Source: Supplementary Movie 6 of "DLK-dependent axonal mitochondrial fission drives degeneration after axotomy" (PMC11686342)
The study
The authors grow human iPSC-derived glutamatergic neurons (i3Neurons), cut single axons with a two-photon laser, and follow by live imaging how the axon and its mitochondria respond. From this point the paper concentrates on the proximal part of the axon, still connected to the cell body.

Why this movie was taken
It belongs to the basic description of the injury response over a long stretch of axon. No mutation or drug is stated for this movie. Green is mitoGFP, a GFP targeted to mitochondria, so each green object is a mitochondrion or a cluster of them; the rest of the axon is not labelled. Single panel, 12 frames. The clock runs from 00:00 to 01:50 and is labelled "min"; the paper describes images every 10 min for this analysis, so it probably reads hours:minutes (about 110 min), but this is not certain. Scale bar 100 µm. Neither the cut site nor the direction of the cell body is marked in the frames.

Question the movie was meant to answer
Do mitochondria along the axon change after the cut, and if so how, where and when?

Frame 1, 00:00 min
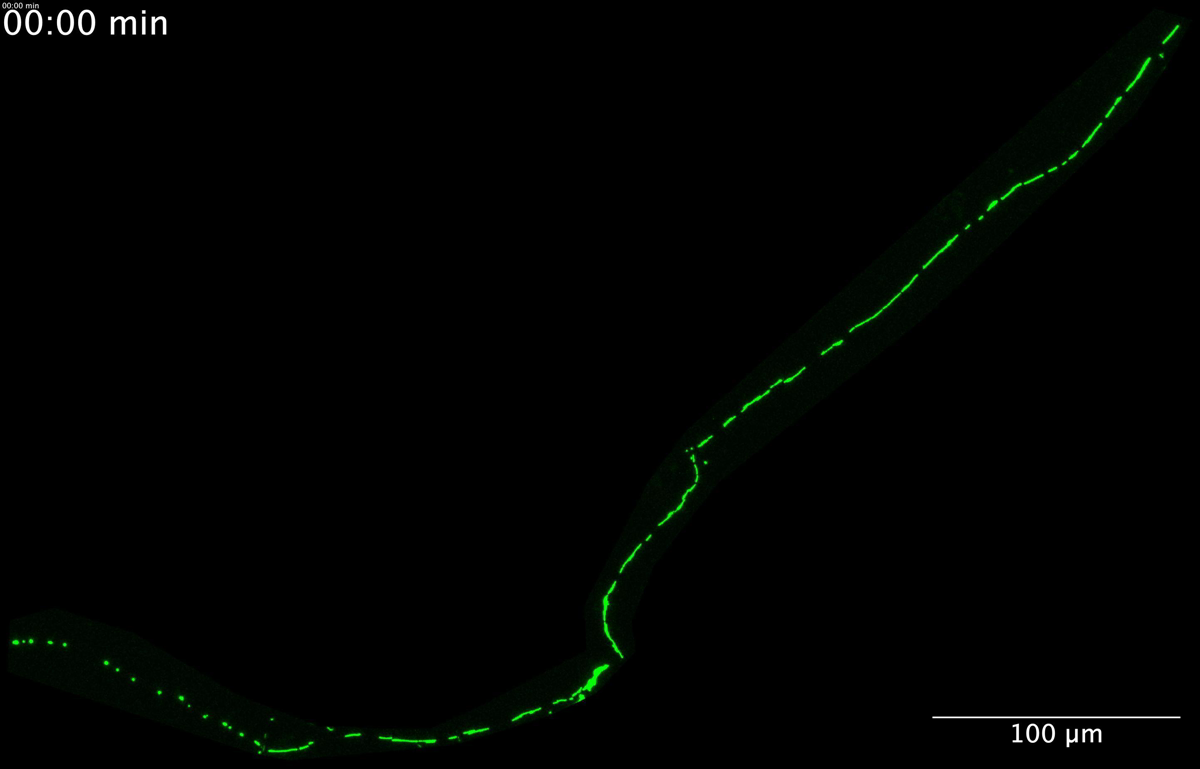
This is a single axon of a human i3Neuron, followed over roughly 600 µm and visible only through mitoGFP in its mitochondria, so the axon's membrane and cytoskeleton have to be inferred. In a healthy axon, mitochondria supply ATP and buffer calcium. Kinesin and dynein carry some along microtubules while many stay docked, and the balance of fusion and fission sets their length. Laser cutting opens the axon to calcium entry and depolarises it. In other neurons, high calcium can halt mitochondria, drive Drp1-dependent fission or make them swell. The experiment asks whether such changes occur here, and how far and how fast they travel from the cut.

At clock zero, most of the axon holds elongated mitochondria lying end to end along its path, many several to tens of micrometres long, although neighbours that touch or overlap would look like one. A thicker cluster sits near the sharp bend. The stretch of about 100 µm at one end is different: its mitochondria are short, separate dots. These may already have fragmented near the cut, with the rest of the axon still unaffected, or this region may have had small mitochondria beforehand. One frame, with no cut site marked and no pre-injury image, cannot decide between these.

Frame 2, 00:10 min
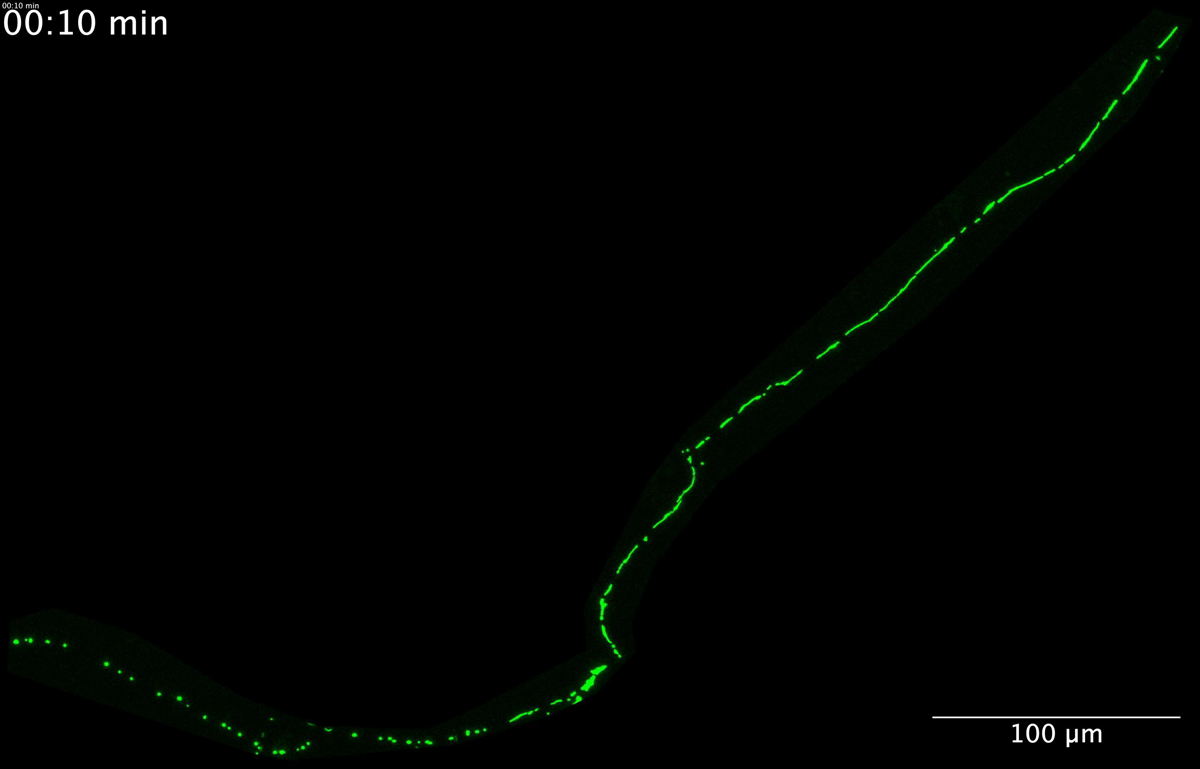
Mitochondria are now fragmenting in the stretch of axon next to the already dotted end. Over roughly 90 µm, the rods have become rows of short, round dots along the same path, so the mitochondria probably divided or pinched where they lay rather than moving away. Closer to the sharp bend the change is only partial: the thick cluster has split into two lumps and the long mitochondrion just past it has gaps, while most mitochondria farther along stay elongated.

This graded, one-directional advance makes it more likely that the dotted end had already fragmented and lies nearer the cut. If the interval is 10 minutes, the boundary moved about 9 µm per minute on average, far slower than electrical spread. Calcium itself may not be slow: in this study's calcium movie of other, vehicle-treated axons, calcium rises along about 160 µm within 5 seconds of the cut and is still raised in most of that stretch 8 minutes later. The boundary may therefore mark where mitochondria have had enough calcium for long enough to divide, as block of mitochondrial calcium uptake prevents fission in cut chick axons (PMC8209475), or a slower signal farther out. Neither calcium nor Drp1 is labelled here, and swelling or constriction without complete division could look similar. The older dots have hardly moved, suggesting little net transport there and no visible recovery by fusion yet.

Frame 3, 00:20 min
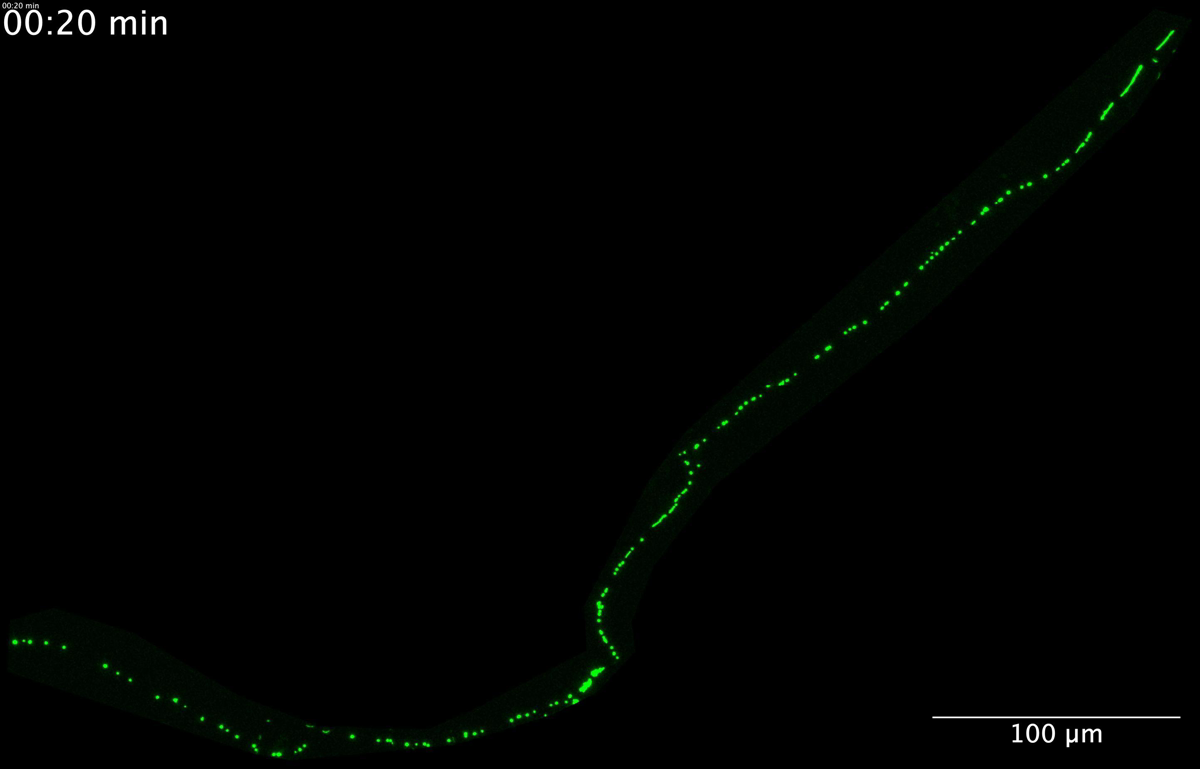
Mitochondrial fragmentation has now swept through most of the imaged axon. Past the sharp bend, nearly all the long mitochondria have become chains of dots within their former footprints, with old gaps largely preserved, which favours division or beading in place over transport. The rounder dots leave more empty axon between them, so the pieces have probably also shortened and rounded up. Only the last 50 µm or so, farthest from the dotted end, keeps clear rods, with short, partly divided ones at the boundary.

The change spread roughly 350 µm in this interval, so the earlier 9 µm per minute was not a steady speed. Simple diffusion from a cut should slow with distance; this acceleration suggests either a self-amplifying signal, perhaps calcium entry or release, or distant mitochondria responding to one signal after a delay. A few short rods and the thick cluster persist behind the front, so mitochondria differ locally in their response. The older dots show no clear re-elongation.

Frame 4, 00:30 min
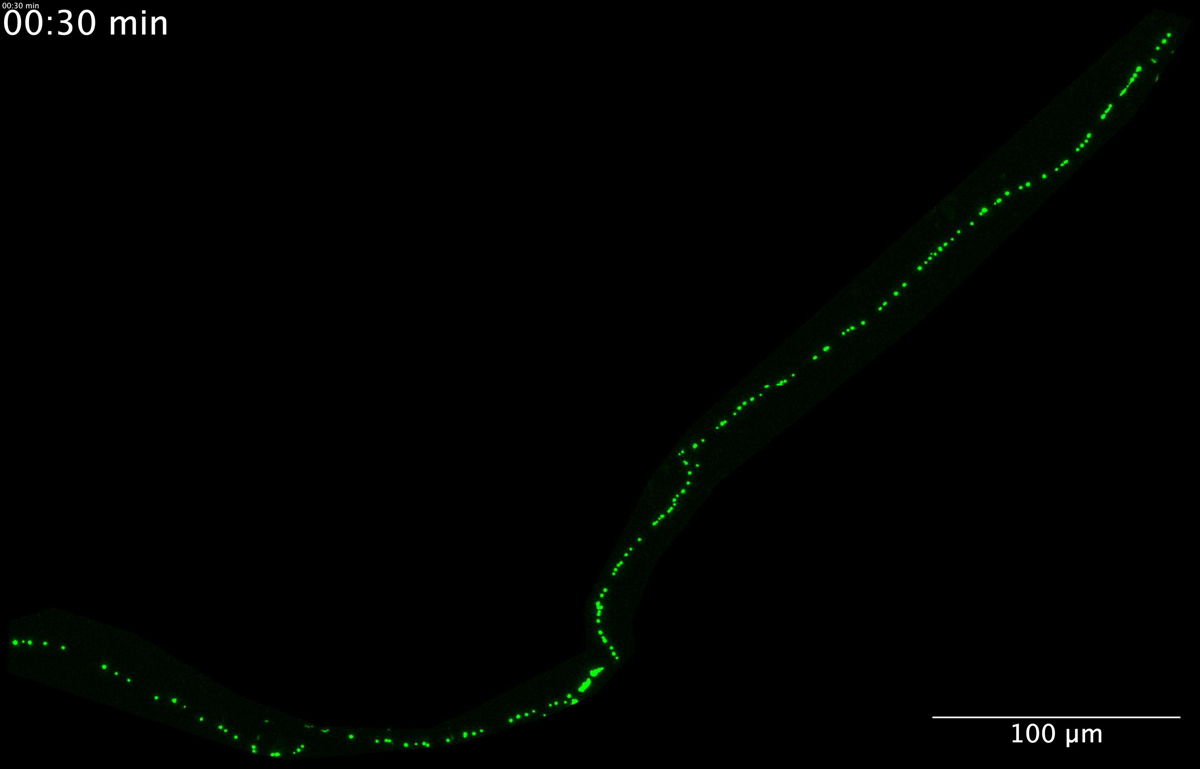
Mitochondrial fragmentation has now reached the far end of the imaged axon. The last long rods there have become a few separate dots or beaded chains within their old outlines, so the response covers roughly 600 µm, and its final extent lies out of view. Because the front ran out of field, the last 50 µm gives only a minimum speed and cannot show whether it slowed.

Behind the front, the short rods that had persisted past the sharp bend have also broken into beads, so they were late rather than resistant, perhaps because they were slower to recruit fission machinery or had a higher threshold. The split thick cluster still looks unchanged, though crowded fragments could merge optically. Elsewhere the dots hold their positions, which suggests stalled or docked mitochondria. Most mitoGFP stays in compact spots, but the far end loses nearly a fifth of its total signal as it fragments, against about 6% at the already dotted end. Rounding or focus could explain this; some loss of matrix GFP or acidification cannot be excluded.

The axon itself is also changing. In the study's companion movie of this same axon, an axon-filling label (probably cytoplasmic mApple) has fallen between the mitochondria to about 15% of its starting level over the first 100 µm, while it stays continuous past the bend. That fill was still continuous where mitochondria were already dotted at 00:00, so fragmentation came before the axon's decline there.

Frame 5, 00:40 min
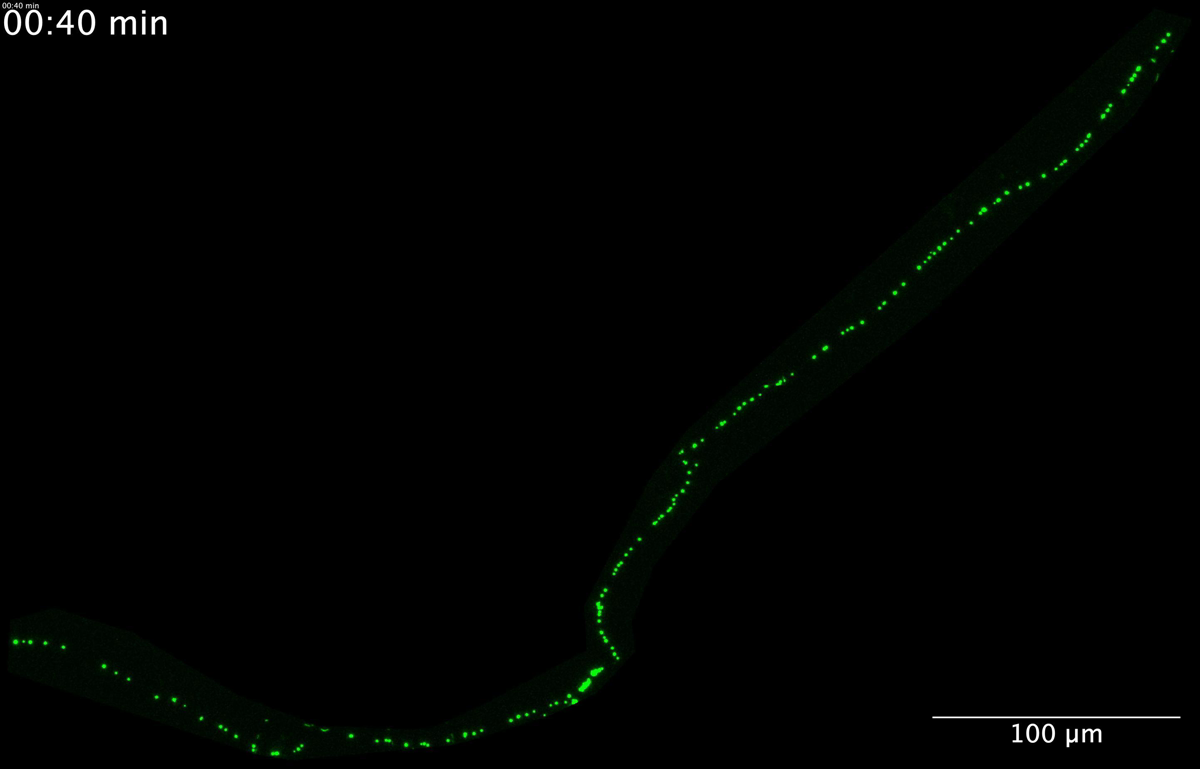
The last mitochondria to respond, at the far end of the axon, are now finishing their fragmentation. Chains that were still joined by narrow necks at 00:30 have resolved into two or three separate round dots within the same outlines. Here beading came before separation, as expected if constriction leads to division, although matrix GFP cannot exclude thin bridges too dim to see, or show that the outer membrane has divided.

Elsewhere the system has reached a plateau. Almost every dot keeps its position, size and spacing, including those at the end that fragmented first, and the thick cluster is unchanged. With most fragments apparently stalled, neighbours have little chance to meet and fuse, which may help keep them short; fusion itself could also be suppressed. Ten-minute sampling could miss brief excursions. The dots neither fade nor re-elongate, so the axon shows neither obvious mitochondrial loss nor recovery so far.

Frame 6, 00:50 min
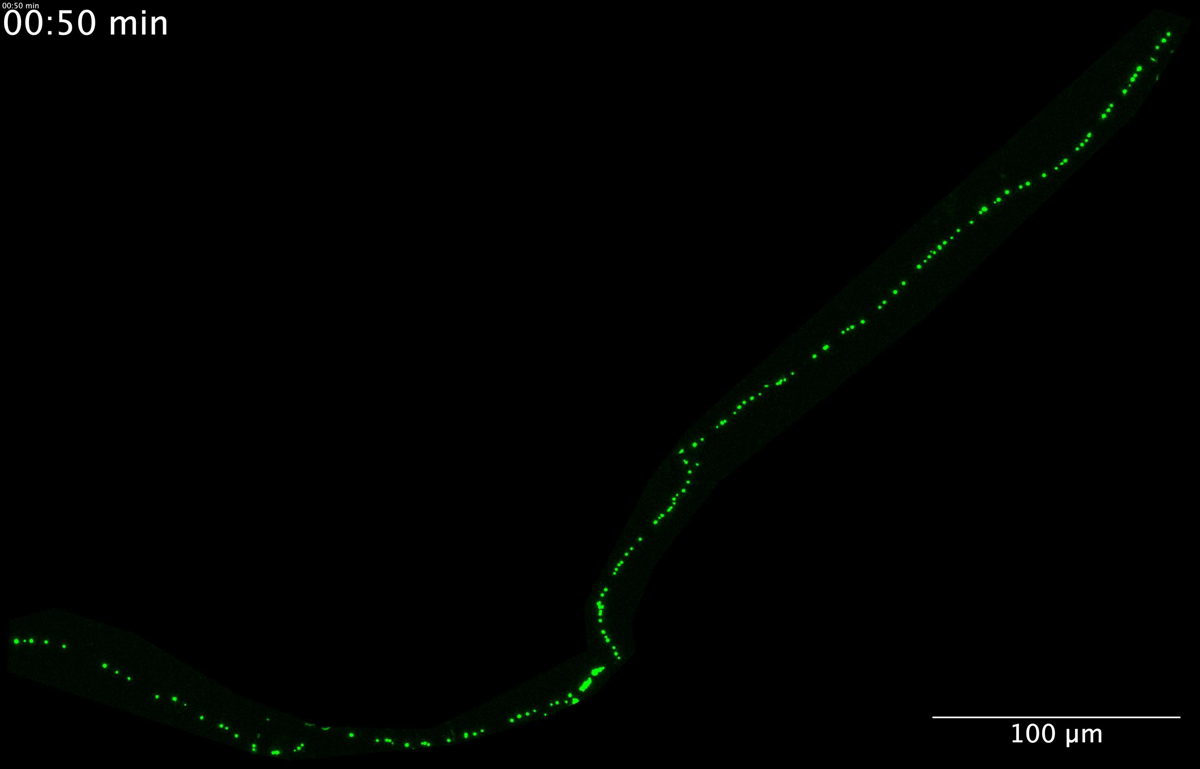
The axon's mitochondria stay in the fragmented state, with no visible new step. Dots along the whole stretch, including those at the far end that separated last, keep their number, spacing and size, and the thick cluster near the sharp bend is unchanged. Division has therefore run to an apparent endpoint: either the fission signal has faded, or the pieces are now too small to divide in a way this resolution would show.

The first mitochondria to fragment have stayed short for at least 50 minutes, if the clock reads hours:minutes, so fusion has not visibly rebuilt them even if the triggering signal was brief. Two causes remain open: the fragments may be too immobile to meet, or their fusion machinery may be impaired, for example by lost membrane potential, which mitoGFP does not report. The retained dots still argue against widespread mitochondrial loss.

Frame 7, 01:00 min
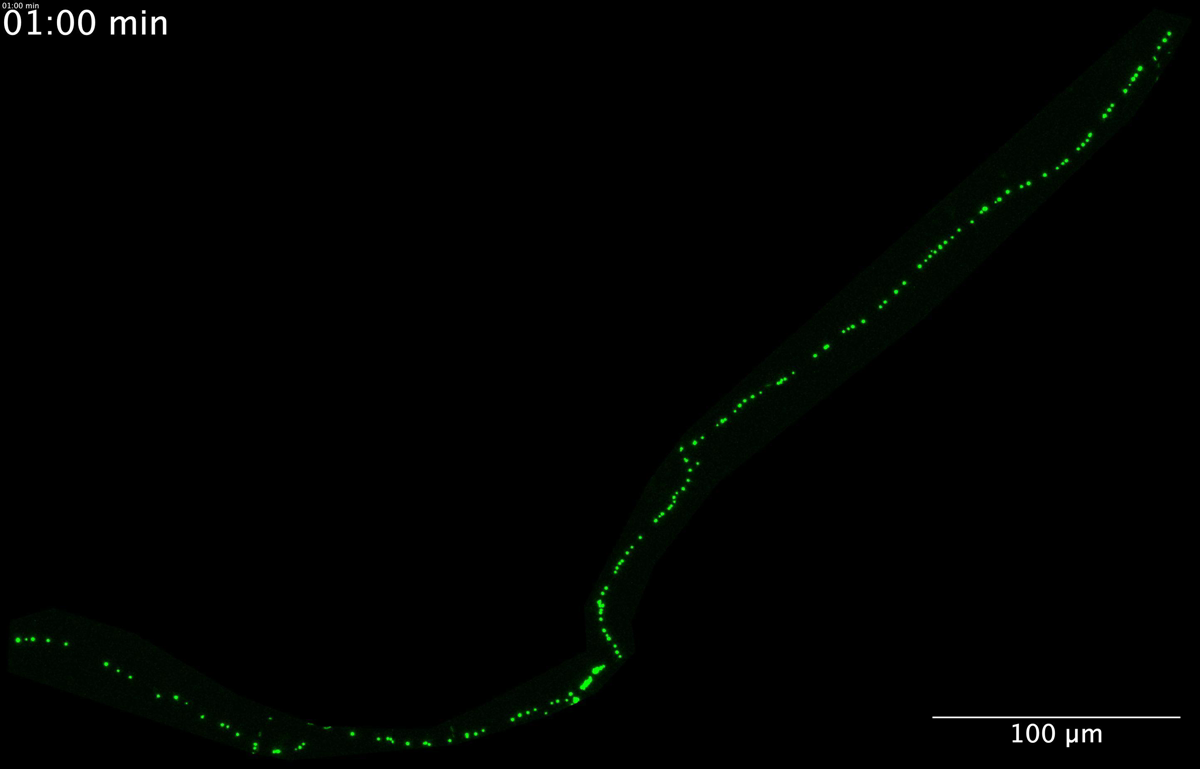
The axon's mitochondria remain fragmented and nearly motionless. Almost every dot can be matched to its partner ten minutes earlier, typically to within a few tenths of a micron, with no chain rejoining into a rod and no further division visible. Fragments only a micron or two apart also stay separate. Distance alone therefore does not easily explain the lack of re-elongation, and reduced fusion becomes somewhat more plausible, although close neighbours may still be docked and not quite touching.

One fragment, past the sharp bend on the side that responded later, is the exception: it now looks dimmer and slightly drawn out. It may have shifted out of focus, begun to move or lost matrix GFP, and a single frame cannot tell which. Its neighbours keep their signal, so this is not a sign of general mitochondrial loss.

The steady row of dots does not mean that the axon is intact. In the companion movie of this same axon, the axon-filling label between mitochondria is down to about a tenth of its starting level over most of the first 200 µm, but still continuous at half to two thirds past the bend. The axon is thus probably leaking, thinning or breaking up from the same end, well behind the mitochondrial front, and loss of an intact, energised axon could itself keep fragments still and unfused there.

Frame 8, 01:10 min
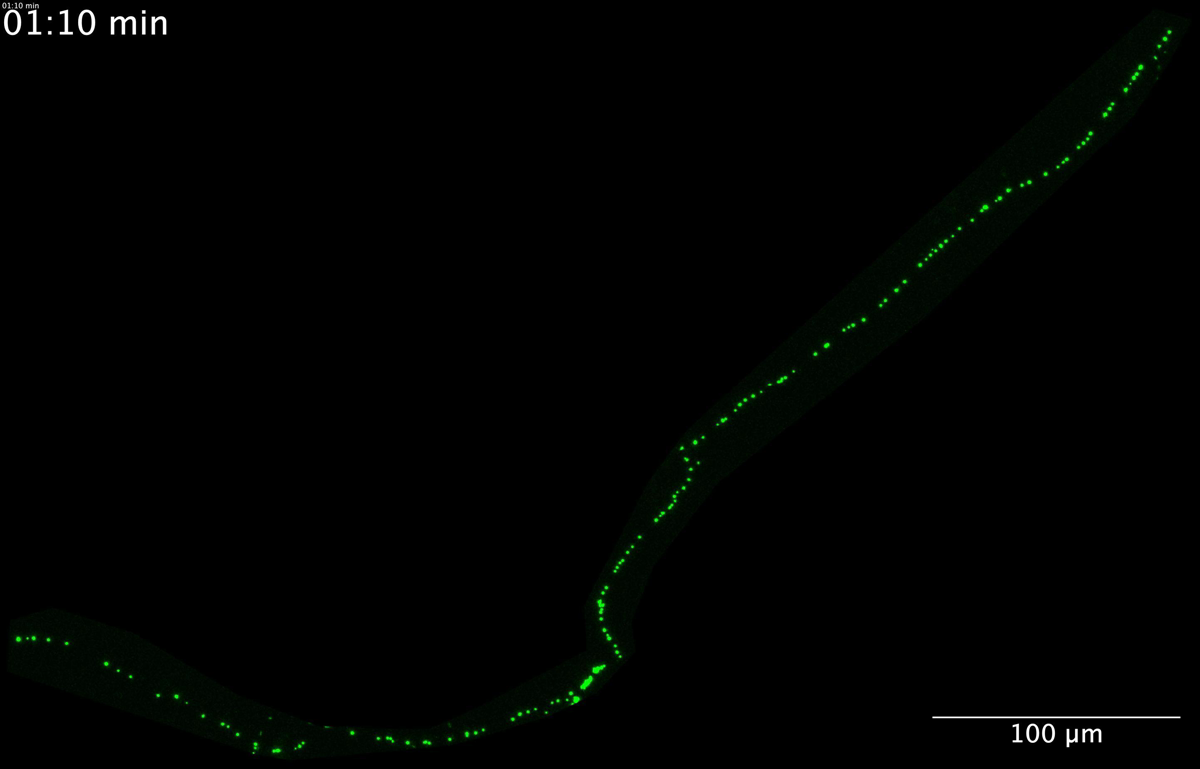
The axon's mitochondria hold their fragmented state for another interval, with no visible division, rejoining or net transport. Dots on both sides of the sharp bend keep their order and spacing, and the thick cluster persists.

The one fragment that looked dim and drawn out at 01:00 is again a compact, brighter dot in the same place. That corrects the earlier suspicion: it had not permanently lost its matrix GFP or begun to travel, and a brief focus shift or a short-lived wobble or shape change is more likely.

The last mitochondria to fragment, at the far end, have now stayed short for about 30 minutes, and the first for at least 70, if the clock reads hours:minutes. Early and late responders therefore share the same stable endpoint, whatever the delay before they divided. Continued fission balanced by fusion could also give a steady average, but the dot-for-dot match makes rapid turnover unlikely; low activity of both, with docked fragments, fits better. MitoGFP cannot show whether these mitochondria still respire.

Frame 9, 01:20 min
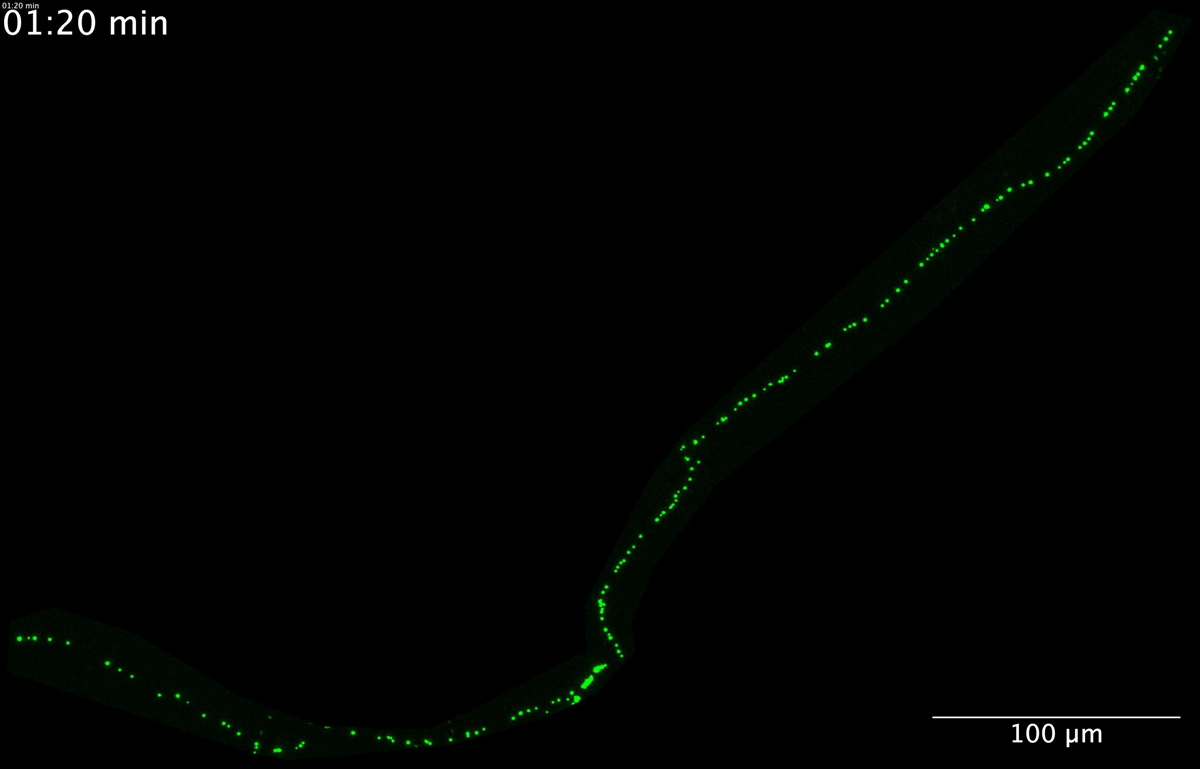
The axon's mitochondria remain fragmented and parked, with no convincing division, rejoining or loss over this interval. The fragments on both sides of the sharp bend keep their order and spacing, and the thick cluster is unchanged. The last mitochondria to fragment have now stayed short for about 40 minutes, if the clock reads hours:minutes.

In other neurons, a motile mitochondrion typically travels a few tenths of a micron to a micron per second, so even intermittent runs could carry it tens of microns or more between frames. The matching positions therefore suggest that most fragments are docked or have lost productive motor transport. Calcium acting through Miro, low ATP or damaged microtubules could each cause this. However, many axonal mitochondria are stationary even without injury, and there is no pre-injury movie here, so the immobility cannot be credited to the cut as confidently as the fragmentation can be placed in time.

